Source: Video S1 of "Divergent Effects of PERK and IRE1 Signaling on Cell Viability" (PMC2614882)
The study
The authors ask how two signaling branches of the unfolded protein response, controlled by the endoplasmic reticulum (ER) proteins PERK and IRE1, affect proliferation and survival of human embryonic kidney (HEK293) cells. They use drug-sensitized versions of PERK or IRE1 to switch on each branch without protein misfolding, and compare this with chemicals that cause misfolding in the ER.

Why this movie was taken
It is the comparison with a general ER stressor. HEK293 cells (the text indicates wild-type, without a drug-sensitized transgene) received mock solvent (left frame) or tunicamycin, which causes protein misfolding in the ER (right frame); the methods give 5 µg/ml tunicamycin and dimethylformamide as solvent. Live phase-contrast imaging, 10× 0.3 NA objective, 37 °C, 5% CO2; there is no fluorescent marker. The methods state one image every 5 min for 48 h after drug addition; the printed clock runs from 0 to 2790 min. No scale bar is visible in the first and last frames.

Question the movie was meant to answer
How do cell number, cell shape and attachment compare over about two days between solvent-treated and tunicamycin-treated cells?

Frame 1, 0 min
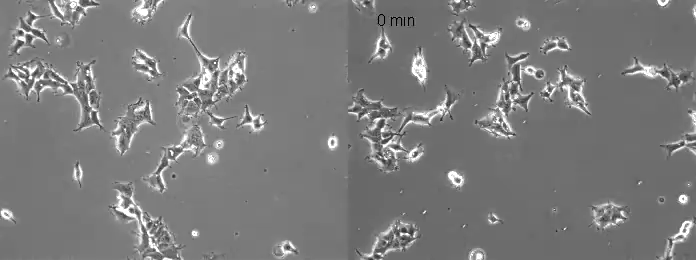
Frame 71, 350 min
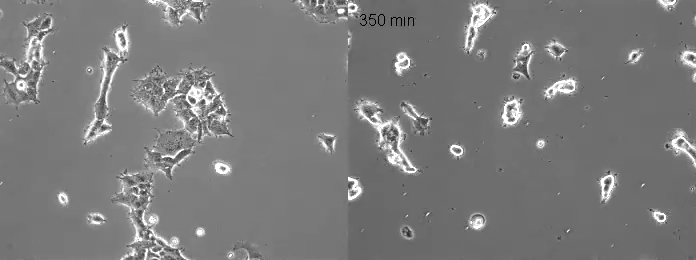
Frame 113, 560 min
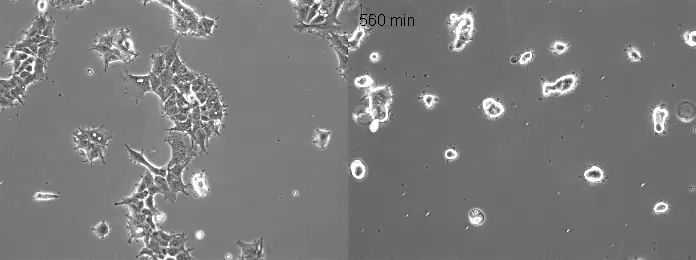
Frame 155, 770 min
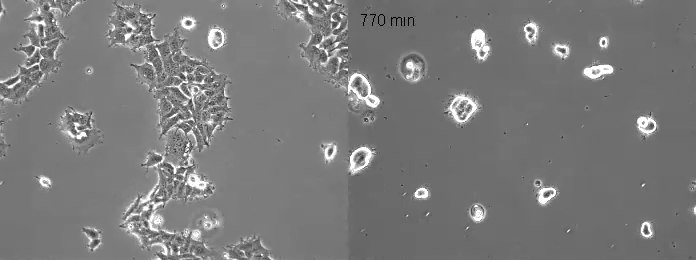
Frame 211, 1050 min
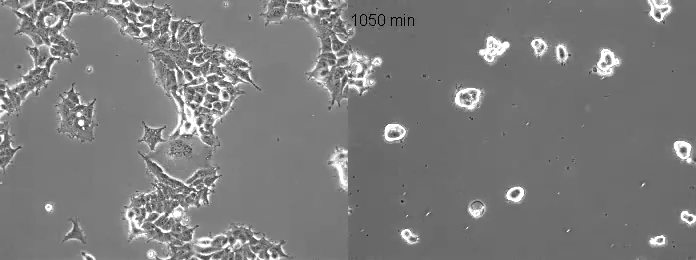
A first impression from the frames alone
Treated cells lose their flat shape within hours, possibly before old adhesion receptors should be depleted. Seen: many treated cells are still angular at about 60 min, retract from about 2 h, and most are rounded or thick by 350 min, while solvent cells keep flat ruffled margins and near-constant coverage. Known: tunicamycin affects newly made glycoproteins, and surface integrins usually last many hours. Inference: receptor loss alone may be too slow. Altered actomyosin tension, loss of a short-lived adhesion glycoprotein, reduced translation or an effect unrelated to protein folding could contribute. Larger starting islands in the solvent field are a partial confounder.

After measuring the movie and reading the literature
Tunicamycin-treated cells pull in within hours
In one filmed field, human kidney cells given tunicamycin pulled in and thickened over two to five hours; a weaker, similar change appeared in one field where the stress sensor PERK was switched on without the drug, but the cause was not tested.

HEK293 cells given tunicamycin lose their flat shape within hours in the one field shown. Of isolated tracks in the first six hours, 13 of 17 treated shrank by at least 20%, against 2 of 9 in solvent. Covered area falls to 0.76 at 2 h, 0.60 at 4 h and about half at 5-6 h, while solvent is at 0.88, 0.93 and 1.0. The bright halo marking thick cells rises from 0.29 to 0.44 of cell area and does not rise in solvent. Objects of matched size still diverge.

Several measurements soften this. The mean track shrinkage rate differs at only p = 0.07. Solvent coverage dips 12% near 2 h, and one solvent island rounds and re-spreads. Part of the first-hour loss is movement out of the centre. The drug difference is therefore clear from about 2.5-3 h, not from 1 h. Some treated tracks contract and re-spread (5 of 17), but so do some untreated ones in Video S2 (3 of 16), so this says nothing specific about the drug.

The cause is untested. The movie carries no signal for receptors, adhesions or tension, so it cannot show whether receptor loss is too slow. The best clue is the paper's second movie. Activating PERK alone, without blocking glycosylation, brings area to 0.77 at 350 min against 1.12 in solvent, and 6 of 19 tracks shrank against 1 of 16. IRE1 activation shows no retraction. This suggests that blocked receptor glycosylation need not be involved in such a retraction. It is weak evidence: one field each, most PERK tracks did not shrink by 20%, later-starting tracks showed no difference, the cells start in poor condition, and activation of either sensor is documented only at 24 and 48 h. Short-lived adhesion glycoproteins remain a strong rival, since tunicamycin cuts desmoglein-1 half-life to 1.7 h in keratinocytes. PERK activity may also follow loss of adhesion rather than cause it.

The paper already reports retraction and detachment, notes that PERK and tunicamycin look alike, and reads them as pointing to apoptosis. Its cell images are at 24 and 48 h and PARP is tested at 48 and 72 h. What is left as new is the early onset. Related work links PERK to protrusions and microtubules at similar times. A decisive test would image size-matched islands for six hours with tunicamycin, thapsigargin or cycloheximide, with and without PERK or ROCK inhibitors, alongside surface integrin.

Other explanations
1. Loss of short-lived or newly made adhesion glycoproteins (27%). For: direct tunicamycin target; in keratinocytes it shortens desmoglein-1 half-life from 4.8 to 1.7 h (PMC6259015). Against: S2 retracts without a glycosylation block. PERK-driven translation block would also remove short-lived proteins, so this overlaps the main explanation.
2. Loss of old surface integrin (8%). Against: timing, if turnover is slow as the first reader says. That is background knowledge; I found no HEK293 half-life. Not excluded.
3. Drug effect outside protein folding, or contamination (8%). Cannot be tested in these movies.
4. Handling transient or field choice (12%). For: solvent dips 12% at 2 h and a similar solvent island rounds at 120-180 min, then re-spreads by 240; both IRE1 halves spread 20-40%, so start-up transients differ by run; one field. Against: solvent recovers, treated does not; size-matched halo differs.
5. Early apoptosis. Cleaved PARP was tested at 0, 48 and 72 h in thapsigargin-treated cells, so early death is not ruled out by blot. Many treated clusters stay intact past 24 h and a few extend spikes at 2150-2630 min, so it is unlikely to explain most of the first retraction.

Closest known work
Nearest: PMC2614882 (opened, source): reports retraction and detachment with tunicamycin and PERK, and their likeness. Left as new: only the onset at hours and its time course.
PMC12548782 (opened, passages): MCF10A, 5 ug/ml tunicamycin for 6 h; PERK acts through translation initiation on ER and non-centrosomal microtubules; PERK loss enlarges protrusions; Fv2E-PERK activation opposes 3D migration. Acute retraction was not found in the passages read.
PMC10165398 (opened, passages): partial de-adhesion triggers ROCK-dependent rounding in HeLa; no ER stress in the passages read.
PMC6259015 (opened, passages): tunicamycin destabilises desmogleins in keratinocytes; cell-cell adhesion.
PMC13648863 (opened, preprint): detachment activates RhoA-ROCK-PERK-eIF2alpha, the reverse direction, which also means PERK activity could follow retraction.
PMC1368985 (abstract only): cycloheximide makes Dictyostelium retract and round.
Ten searches; older closed papers not reachable.

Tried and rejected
Island size as full explanation: rejected, size-matched halo diverges. Emigration: contributes in the first hour, not a full explanation after 3 h. Drift, background, repeated frames: none found. Threshold: three values agree. Reversibility as evidence for a drug-specific tension change: dropped, since untreated tracks also reverse (3 of 16 in S2 solvent). Track rate alone: p = 0.07 in the main movie. 'Near-constant coverage' in solvent: only roughly true. Solidity and circularity: uninformative.

